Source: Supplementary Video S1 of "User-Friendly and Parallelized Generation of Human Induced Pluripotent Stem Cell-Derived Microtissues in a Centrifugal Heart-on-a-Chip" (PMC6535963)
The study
The authors build a microfluidic chip in which a centrifuge drives heart muscle cells from a tilted main channel (500 µm wide) into parallel dog bone-shaped chambers (shaft 150 µm wide, 1 mm long). They culture the tissues and analyse beating from bright-field video.

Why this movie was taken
It shows a chip given more cells than the chambers hold, so the main channel is filled too. The label reads "connected hiPSC-derived cardiac µ-tissues, d4" (taken as day 4 after loading); the cell line is not stated for this movie. No drug is mentioned. Top left: bright-field video. Top right: the same video with red arrows for local motion computed by optical flow (block matching between frames). Bottom: spatially averaged speed (µm/s) against time; a red dot marks the current time. Medium channels lie in a separate layer above the chambers. Recorded at 17 frames per second; about 4 s shown. Scale bar 700 µm.

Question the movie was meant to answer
How do neighbouring tissues move, and how are their movements related in time, when the main channel also contains cells?

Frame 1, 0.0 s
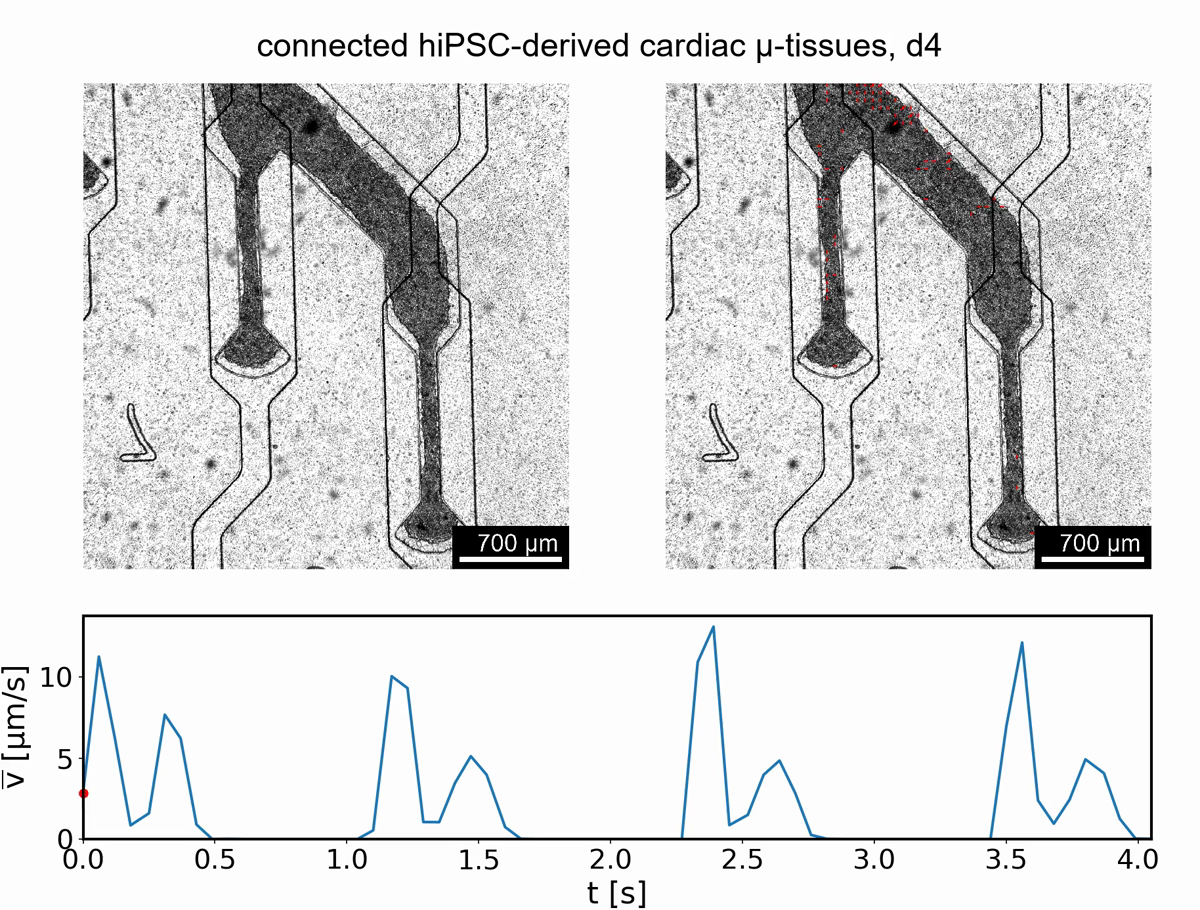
Human iPSC-derived heart muscle cells have formed one continuous tissue here: two narrow fibres in the dog bone shafts, each ending in a broad knob, are bridged by the cell-filled main channel. The tissue looks dense and stands back from the walls in places, most clearly around the end knobs, so the cells have probably compacted by pulling on one another and their matrix.

In cardiac muscle generally, an action potential lets calcium into each cell, calcium release from internal stores follows, and myosin pulls on actin; gap junctions carry the excitation onward while adhesive junctions transmit force. The overfilled channel therefore tests whether a living bridge makes neighbouring fibres beat as one. Motion alone cannot fully separate electrical coupling from passive tugging, since a pulled tissue moves too.

At this moment a beat is probably just beginning. Mean speed is about 3 µm/s, on the steep rise to a peak near 11. Motion vectors cluster in the main channel tissue near the first chamber's junction, with some along that fibre and only a few in the farther one. Excitation may be arriving from that side, but one frame of small, pixel-limited displacements cannot establish a direction.

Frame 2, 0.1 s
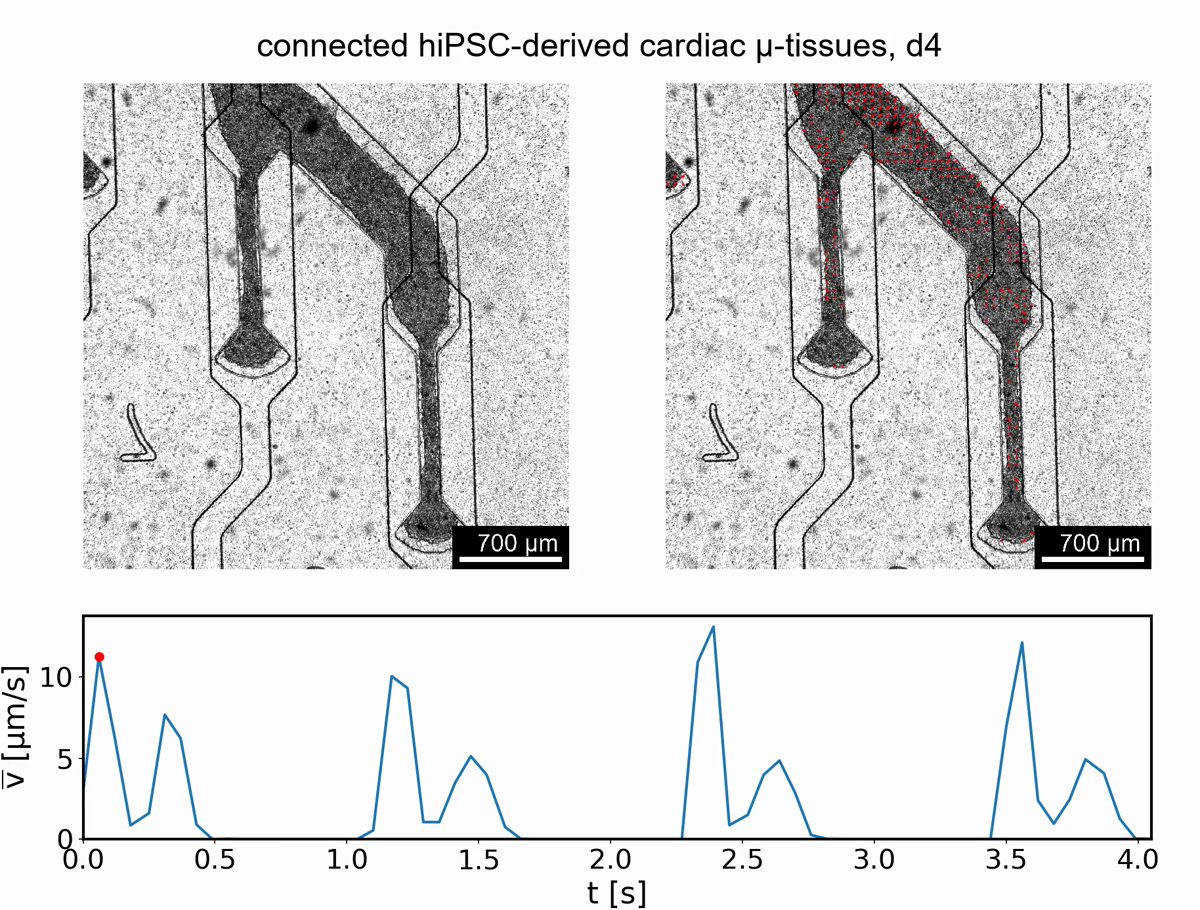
The connected tissue is now contracting as a whole, and its mean speed has risen within one frame (about 60 ms) to roughly 11 µm/s. This peak is the fastest shortening, when many myosin heads are probably cycling on calcium-activated actin; the tissue need not be at its shortest yet. Motion now runs along the bridge into the farther chamber's upper knob and down its shaft, and it has also strengthened around the first chamber's entrance.

The knob of a third tissue, at the field's edge, has begun moving too, so the beat extends beyond these two fibres. Covering up to 3 mm in one frame would need about 5 cm/s, which is plausible for gap-junction conduction: small chips of iPSC-derived heart muscle have shown waves from 1.4 to over 10 cm/s (PMC13628578). A few far-fibre vectors were already present, however, and mechanical pulling is faster still, so neither route nor origin is settled. The first fibre's end knob barely moves, perhaps because its wide end resists the pull.

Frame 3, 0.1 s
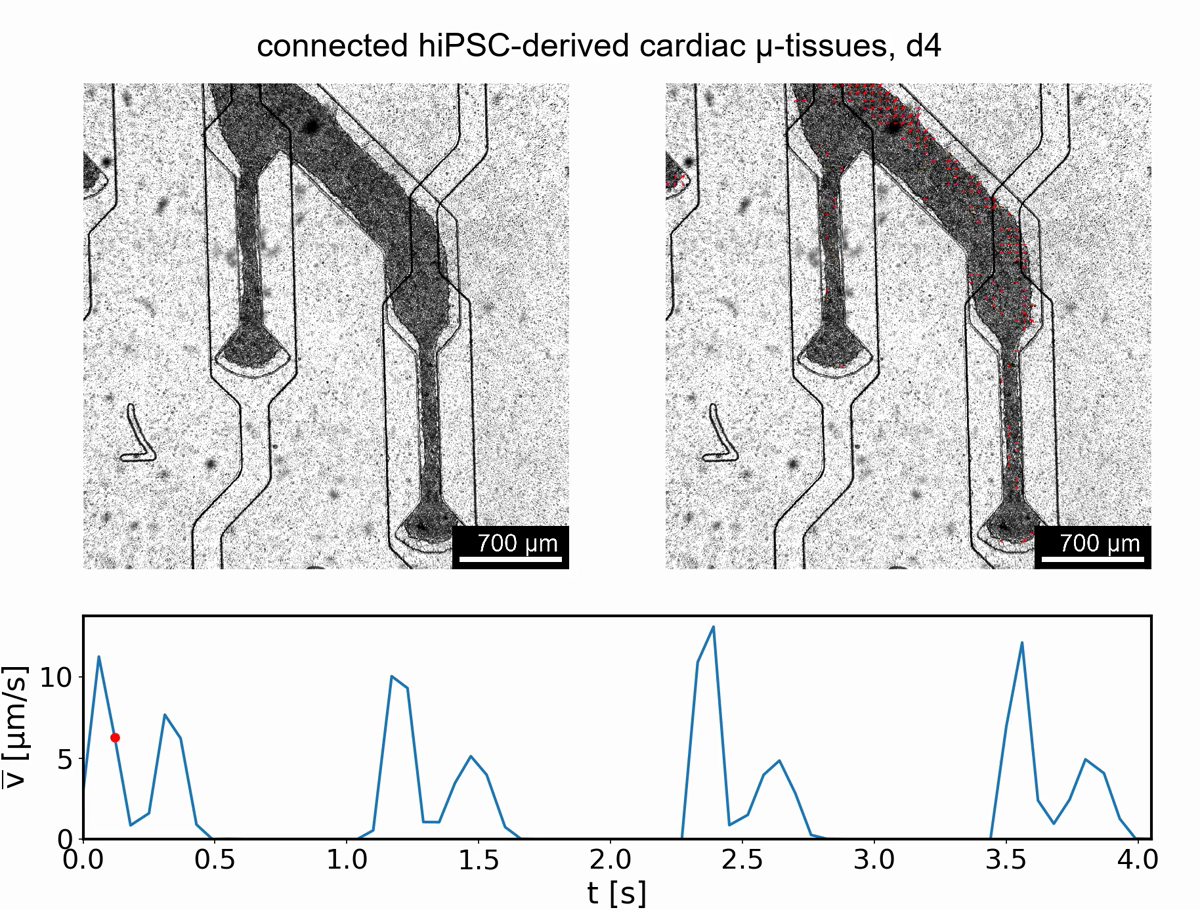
The tissue is probably still shortening, but more slowly: mean speed has dropped from about 11 to 6 µm/s one frame after the peak. The trace reports speed without direction, so this fall is not yet relaxation; the second, smaller hump ahead is the likelier sign of re-lengthening. Force can remain high while shortening slows, because myosin now works against stretched matrix, anchored ends and cells already compressed.

The slowing is uneven. The first fibre and the tissue at its entrance have nearly stopped, while motion persists along the bridge's outer margin, in the farther chamber's upper knob and patchily down its shaft. The third tissue's knob also still moves. The outer margin stands clear of the wall, so it is probably freer to travel than the better supported interior. The first fibre's earlier quieting could mean earlier activation or simply a stiffer load, and slow movement may fall below the pixel-limited detection.

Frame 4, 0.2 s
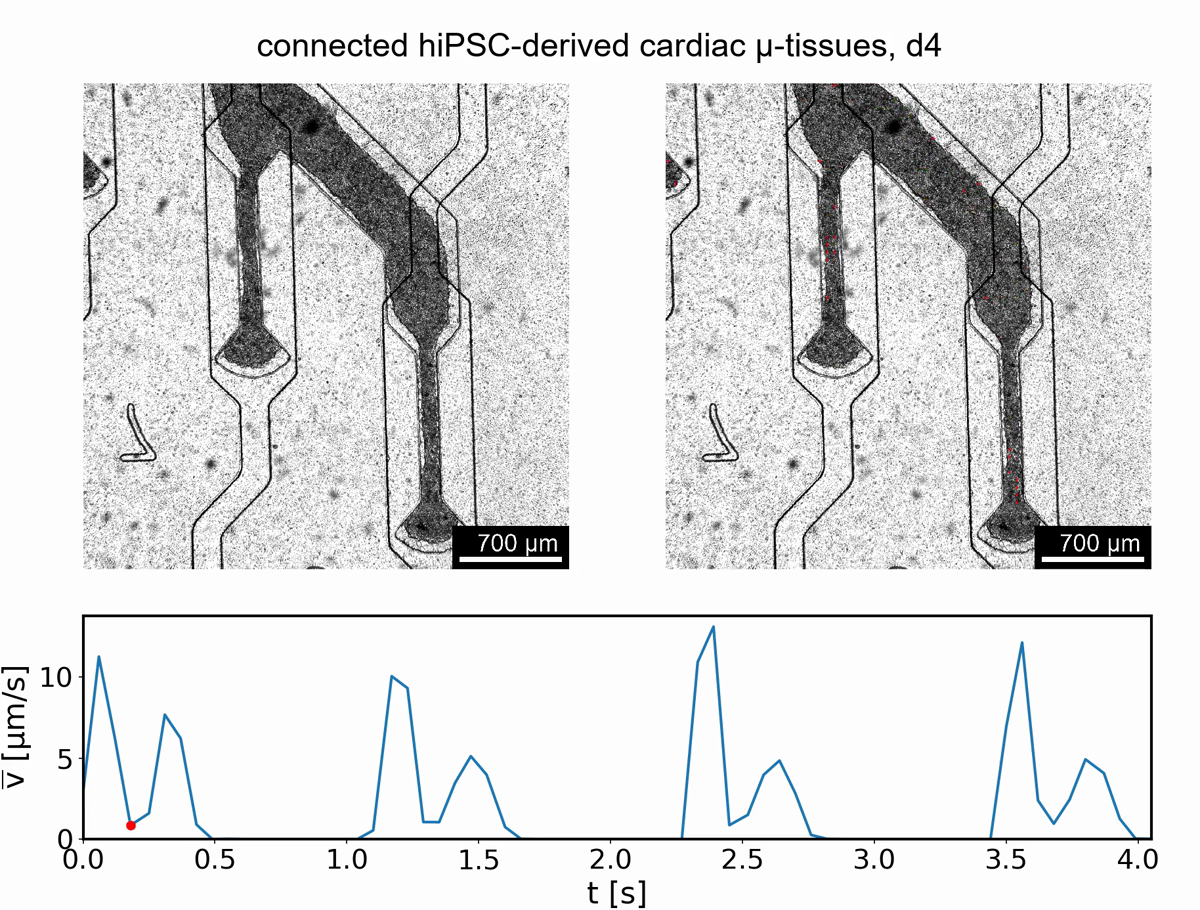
The connected tissue has probably reached its turning point: it is close to its shortest and held there, not resting. Mean speed has fallen to just under 1 µm/s. In heart muscle generally, this is when pumps such as SERCA are already clearing calcium while many cross-bridges still hold force, so contraction and elastic recoil nearly balance.

The bridge has drawn its outer margin inward by about 2 µm, and both fibres have shortened within themselves. The upper farther shaft has moved toward its end knob while the stretch below it moved toward the bridge, by up to about 1 µm each, and the upper first shaft has moved away from the bridge. A silent fibre pulled by its neighbours would be stretched instead, so both are probably contracting actively, with the necks next to the main channel tissue yielding.

The bridge and the farther chamber's upper knob have gone almost still together. The movements that persist differ in meaning: the first midshaft, which paused one frame ago, and probably the low farther shaft are already heading back, while the third tissue's knob is still moving inward. The midshaft has thus turned before the bridge, through earlier activation, earlier relaxation or a pull from neighbours still contracting.

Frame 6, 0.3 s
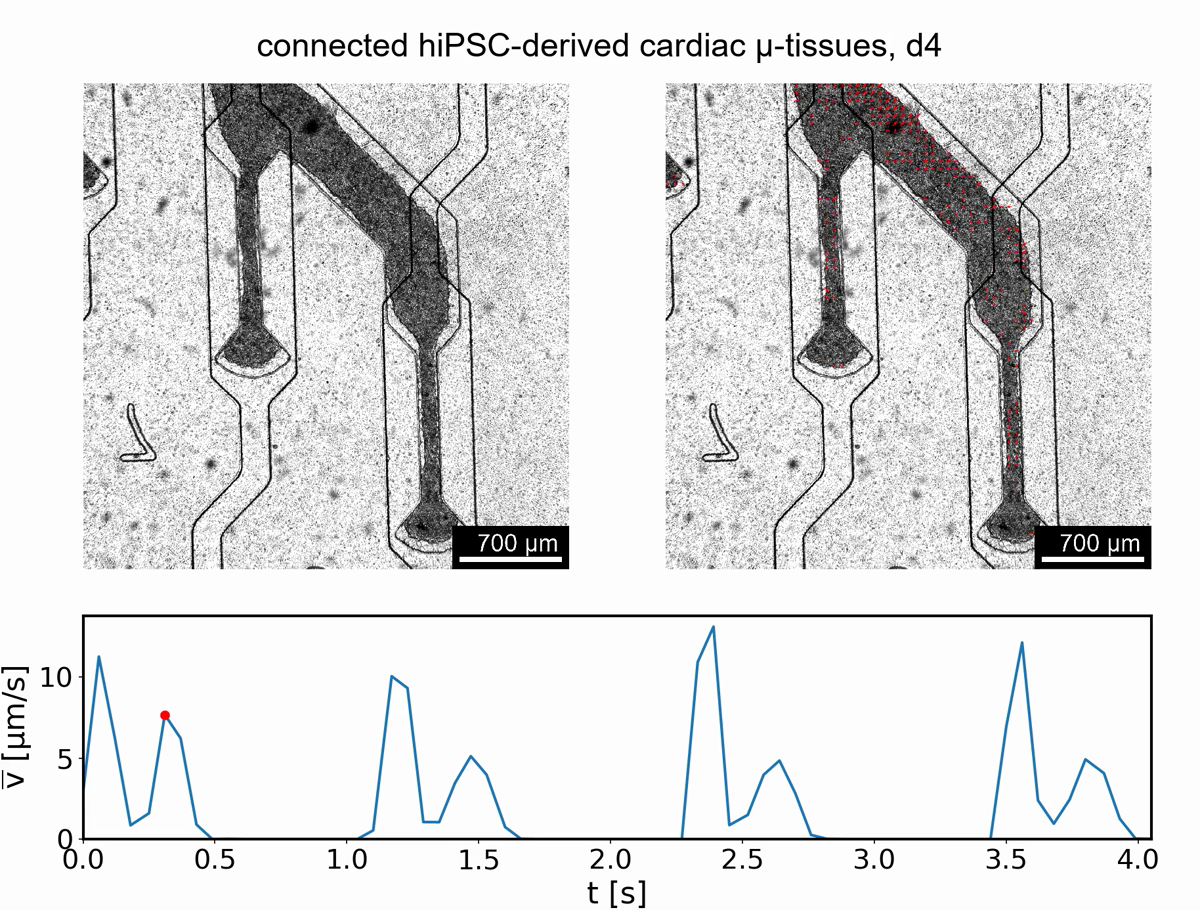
The connected tissue is now relaxing and lengthening again. Mean speed stayed near 1.6 µm/s for one frame, then jumped to about 7.7, the top of the second hump. In heart muscle generally, SERCA and the sodium-calcium exchanger lower calcium, cross-bridges let go, and compressed titin and strained matrix and attachments recoil. This recoil is slower than shortening, probably because calcium removal and cross-bridge detachment take time.

The first midshaft had begun its return already; the bridge's outer margin and the farther upper knob followed. Motion is now strongest along that margin near the first chamber, where many vectors lie across the bridge's length as the free edge springs back toward the wall. Both shafts move too, while the first fibre's end knob stays nearly still. The third tissue's knob stood still for one frame while the rest sped up and moves again only now, so it probably turns around about one frame late. Shared relaxation fits one common beat in fibres that each contracted actively, but motion alone cannot show how excitation passes between them.

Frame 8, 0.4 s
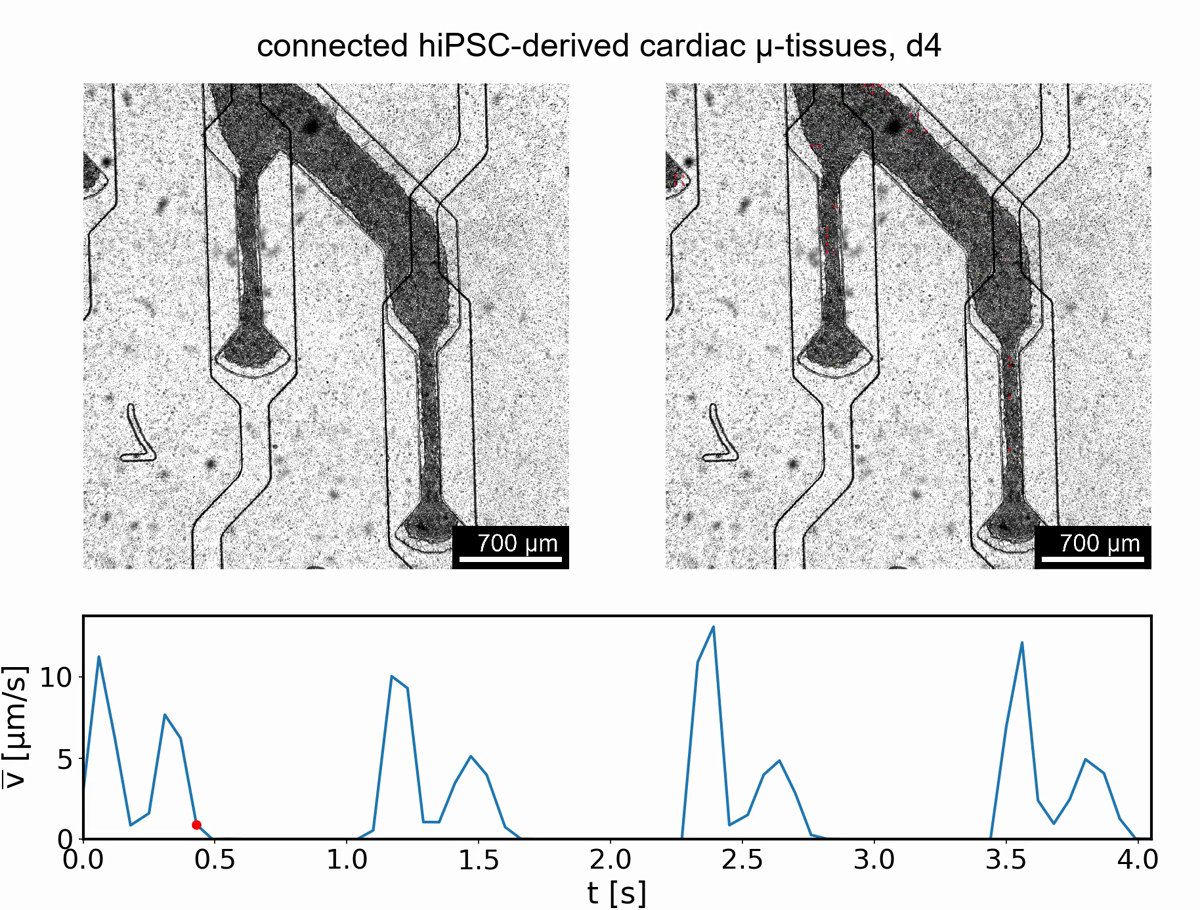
The tissue has almost finished relaxing and is settling at its resting length. Mean speed held near 6 µm/s for one more frame, then fell below 1. During that frame, recoil continued along the bridge's outer margin and in the farther upper knob, while the first shaft was already quieter. Most cross-bridges have probably detached, leaving little elastic strain to drive movement.

What remains is scattered: a few vectors at the bridge margin and in both shafts, and more persistent motion in the third tissue's knob. These parts may be releasing slightly later or recoiling against softer loads, but such small movements cannot rank them.

This low speed differs from the one at the turning point. There, force was probably held; here it is probably nearly spent, because the trace next goes to zero and stays there for about half a second. Apparent stillness means only motion below detection, so calcium may still be falling. All regions becoming quiet nearly together fits one shared beat, with coupling still unproven.

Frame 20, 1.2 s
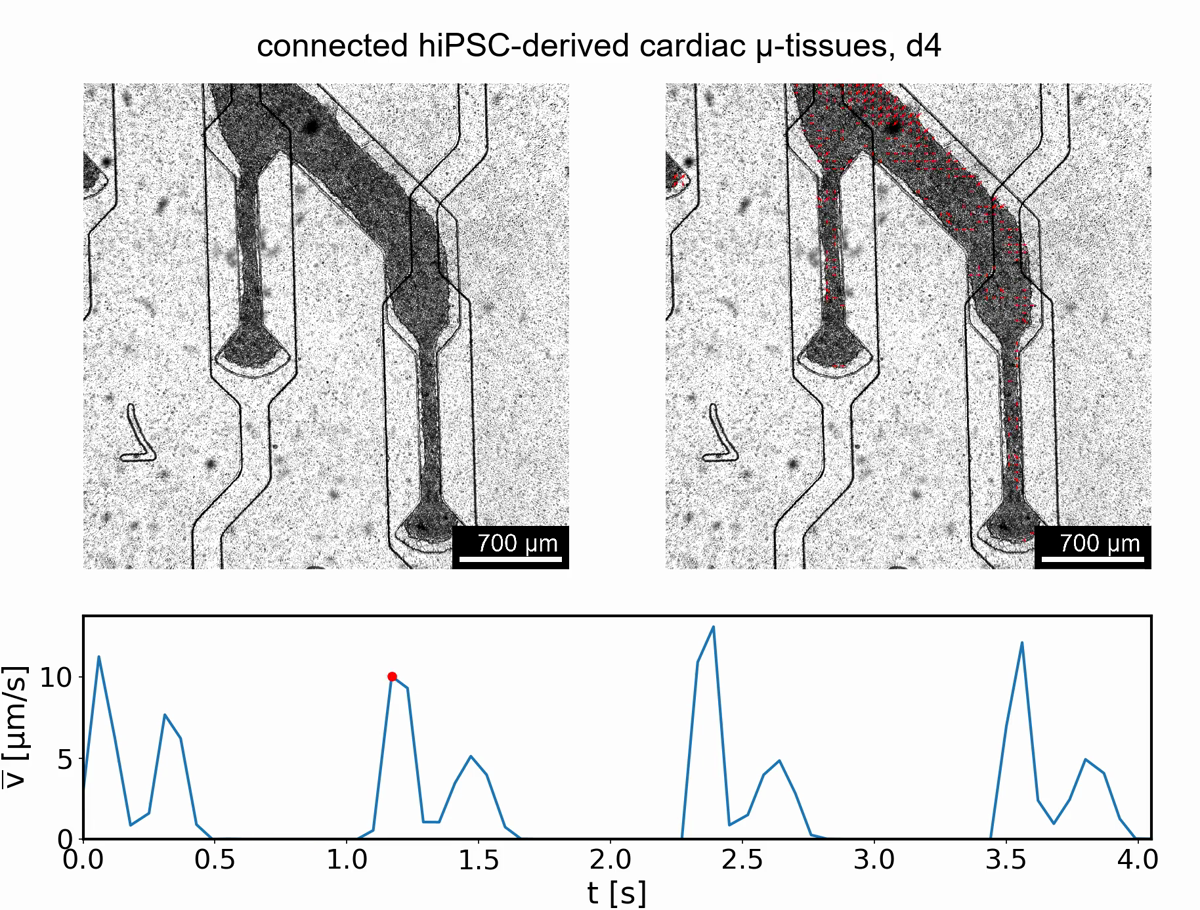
The tissue has rested and is now contracting again, so one full cycle has passed. From about 0.5 to 1.05 s no part moved detectably: neither fibre, the bridge nor the third tissue's knob made a beat of its own. The first fibre then moved ahead of the rest. At 1.1 s small displacements appeared along its shaft and at its entrance, with almost none in the bridge and none in the farther fibre or the third tissue's knob. One frame later all had joined, and mean speed had jumped from about 0.5 to 10 µm/s.

This beat may therefore start in, or enter from, the first chamber's side, although a thin fibre may also shorten visibly sooner than the thick bridge. Peaks lie about 1.1 s apart, roughly 54 beats per minute. No pacing is mentioned, so immature cells are probably depolarising spontaneously during the pause, through funny current and calcium cycling, until the fastest group fires and excites the rest.

Motion is again densest along the bridge's outer margin near the first chamber, probably where the tissue is freest to move, so it need not mark the pacemaker. Shared rest followed by a shared beat argues against independent rhythms.

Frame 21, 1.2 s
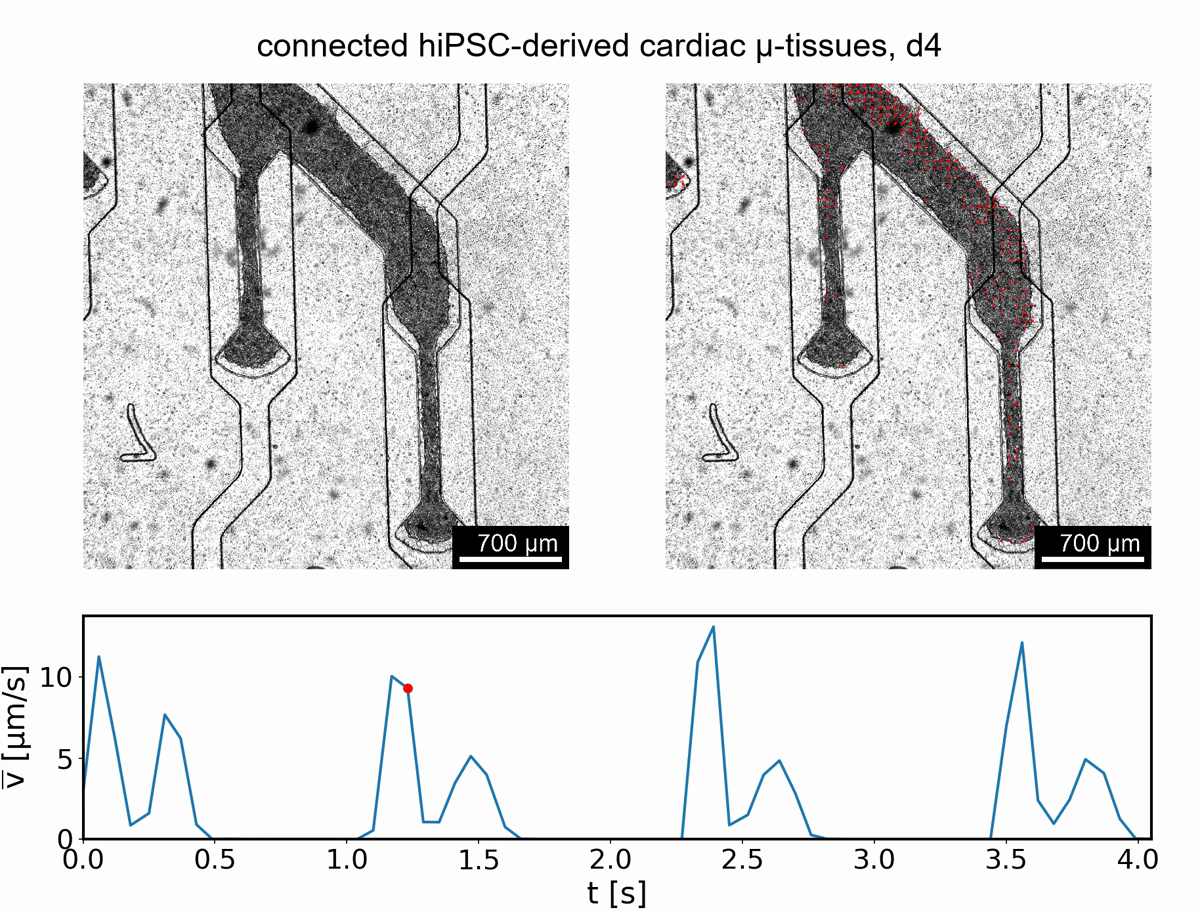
The tissue is still shortening in its second beat, near full speed: mean speed has eased only from about 10 to 9 µm/s. The first beat had a sharper peak, but frames 60 ms apart can straddle the maximum. Summed over the rise and fall, both contractions give about 1.2 µm of average movement, so the lower peak probably does not mean weaker force.

Beneath that steady average, motion has shifted. The first chamber's entrance and the middle and lower parts of its shaft have quieted, along with the bridge's inner part. The bridge's outer margin keeps moving, largely across its length, and motion has strengthened in the farther upper knob, while the farther shaft and third tissue's knob still move.

The first fibre also quieted early in the previous beat, and this time it was seen to start one frame before the rest. Earlier activation would explain both, but a thin fibre that reaches its limit sooner against a stiffer load could also quiet first.

